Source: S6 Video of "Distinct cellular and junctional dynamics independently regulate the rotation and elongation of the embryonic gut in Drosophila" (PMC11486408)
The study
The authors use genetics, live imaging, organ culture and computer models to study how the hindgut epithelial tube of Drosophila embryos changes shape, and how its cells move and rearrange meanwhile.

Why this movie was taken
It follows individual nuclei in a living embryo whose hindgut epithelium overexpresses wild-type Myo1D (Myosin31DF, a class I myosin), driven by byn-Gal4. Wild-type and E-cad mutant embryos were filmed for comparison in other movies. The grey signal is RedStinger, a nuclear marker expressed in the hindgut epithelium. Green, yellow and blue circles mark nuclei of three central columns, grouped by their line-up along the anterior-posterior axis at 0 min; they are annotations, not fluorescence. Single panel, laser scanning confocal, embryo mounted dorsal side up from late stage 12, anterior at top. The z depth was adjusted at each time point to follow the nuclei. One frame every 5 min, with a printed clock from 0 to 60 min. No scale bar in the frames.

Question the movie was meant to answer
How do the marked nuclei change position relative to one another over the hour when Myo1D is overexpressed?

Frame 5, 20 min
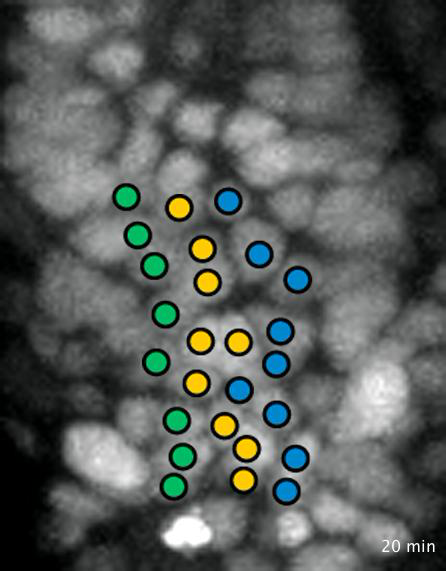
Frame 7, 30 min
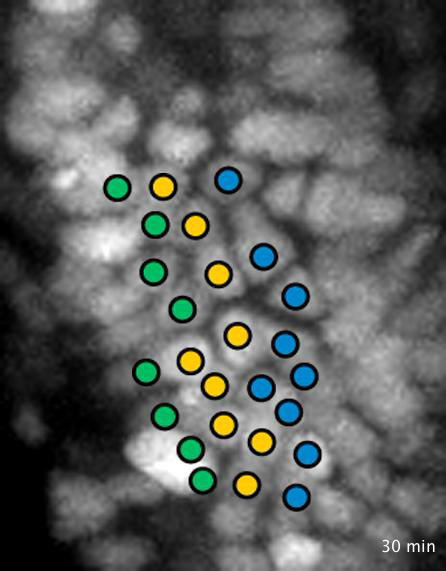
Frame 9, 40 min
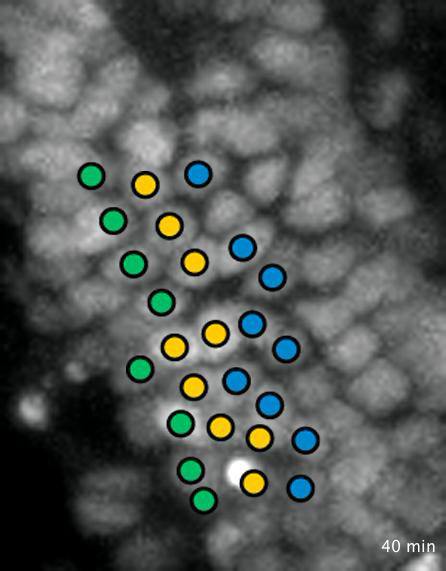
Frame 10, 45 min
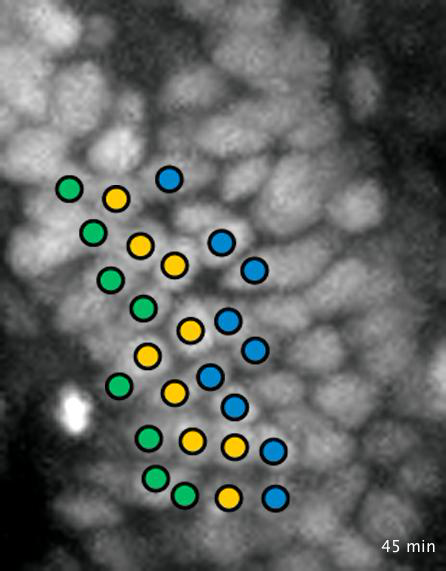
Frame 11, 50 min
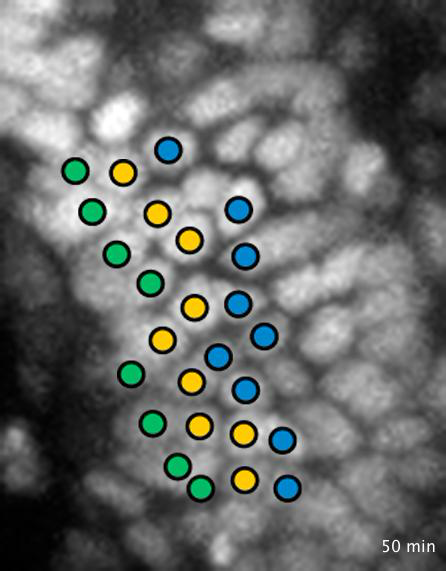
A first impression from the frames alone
First column breaks into two offset segments that each tilt about twice as much as the whole column. In the frames the first column starts as one nearly straight file from its second to eighth nuclei. By 60 min it is two parallel slanted files of four, and the fifth nucleus lies farther left than the fourth. By my estimates from the marked positions, nuclei 2-4 turn from near vertical to about 35 degrees anterior-left. Nuclei 5-8 turn from about 0 to about 33 degrees. The end-to-end line of the column tilts only about 15 degrees, because the step at the break runs the opposite way and cancels part of the slide. The column average therefore probably understates local sliding. Inference: the tissue may relieve its shear at discrete break lines between coherently sliding groups, rather than sliding evenly at every cell pair.

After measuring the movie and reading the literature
A neighbour cell splits a tilting nuclear column
In one fly hindgut overexpressing Myo1D, the left-hand file of eight marked nuclei splits into two tilted groups of four as a nucleus from the next file moves into the gap, which looks like the ordinary cell intercalation that lengthens the gut and gives no support for slippage along a fault line.

What could not be tested comes first: this movie has no membrane label and no 3D data, so loss of cell contact is inferred, and everything below rests on one column of one embryo.

Hindgut cells slide left over the cells behind them, which twists the tube, and wedge between one another, which lengthens it. The first reader saw the left-hand file split in two and proposed slippage along a break line.

The split is there. Nuclei 2-4 turn from -3 to 36 degrees and nuclei 5-8 from 1 to 32, while the end-to-end line goes from 5 to 20, beyond simulated placement error. Part of the 'twice' comes from comparing unlike sets: nuclei 2-8 turned 23 degrees, and the upper segment including nucleus 1 only 14.

The measurements do not support a slip plane. The pair at the break hardly turned (-10 to -12 degrees); it came apart, from 42 to 99 pixels. The upper four nuclei moved 45-57 pixels in y and the lower four 101-108, so the jump is along the gut axis. Sideways movement, the sliding itself, fits a line (90%) better than a step (75%). A yellow nucleus moved from 49 to 10 pixels right of the file's line and sits in the gap. Two column neighbours separated by a third cell is how this group defines intercalation. Against a completed exchange, no left-hand partner is seen: the area left of that nucleus is dark at 60 minutes.

Other movies give moderate support. Counter-sliding pairs are about as common in wild type (4 of 20) and DMSO (4 of 18) as here (4 of 23), and wild type has a similar kink, though without a cell detected in it. A nucleus newly in a widened gap occurs in 2 of 23 pairs here, 2 of 20 in wild type, 1 of 24 in E-cad, 0 of 26 with Y-27632, but also 0 of 18 in DMSO, so the drug result does not discriminate. Scatter about uniform deformation is 0.33 of a nuclear spacing here, 0.32 in wild type.

The paper measures sliding pair by pair, counts intercalation at 7.8% in this genotype, and shows this embryo in Fig 1F with the gap visible. Its simulation with both processes breaks the marked column into tilted segments; sliding alone does not (S4 Fig). It does not comment on this split.

Blue circles differ between Fig 1F2-F3 and the movie; green and yellow agree. Overall: a real split, most likely an ordinary intercalation inside a sliding column.

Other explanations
1) Discrete break lines between coherent sliding groups (the reader's reading): about 5%. For: each green block of four moved almost together in y, more sharply than the affine fit allows, and pair 4-5 departs from the affine prediction by about 2 placement SD. Against: the offset opposes the shear; sideways displacement is not step-like; yellow and blue have weaker y steps (R2 0.75 and 0.62, below their line fits) and counter-sliding pairs at 4-5 (yellow) and 2-3 (blue), with no line shown to cross the tissue. The 3D test needed to exclude it fully was not possible.
2) Random pair-to-pair scatter without neighbour exchange: about 7%. Resampled wild-type, DMSO and Myo1D pairs give at least one interior counter-sliding pair in 53% of 7-pair columns, so the kink alone is unremarkable. Against as sole cause: the 2.3-fold gap with a nucleus moving into it.
3) Curvature, focus depth or nucleus re-selection: about 10%. Depth was adjusted by hand, only 2D is available, and the column lies at the left edge of signal at 60 min. Against: gradual opening over about 35 min and the same green and yellow marks in published Fig 1F. The blue marks disagree: Fig 1F2 and F3 carry an extra upper blue nucleus near blue 1-2 and lack one central blue nucleus marked in the movie, so blue-column measurements are unreliable.

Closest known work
Nearest, opened: PMC11486408 (source) has the same embryo, both processes, and broken tilted columns in simulation; it does not describe this column's split. PMC5997448 (Inaki 2018, passages read): same tissue and column marking, defines intercalation as two column cells separated by an intervening cell, 9.2% in wild type with no left-right bias, and notes intercalation might amplify asymmetry by lengthening tilted columns; genotypes differ (wild type, Myo31DF mutant). Not opened beyond search abstracts: PMC4682055 (genitalia rotation by biased junction remodelling), PMC5516087 (vertex model of genitalia). Left as new: only the measurement that this one column's lengthening sits almost wholly at one gap.

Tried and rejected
Step versus line fits of x and y displacement in every column of six movies. Affine fit to the whole patch. Position-noise simulation. Every possible break position in wild type, DMSO and E-cad: turns vary by position, no privileged line. Wedge-in count in all six movies: low everywhere, none with widening in DMSO. Search for a nucleus left of yellow 5: not seen at 60 min. Par-3 pairs are not used as evidence of breaks because some turn by up to 151 deg and nearest-assignment tracking may have swapped neighbours. Membrane movies S1 and S5 were not opened (five-movie limit).

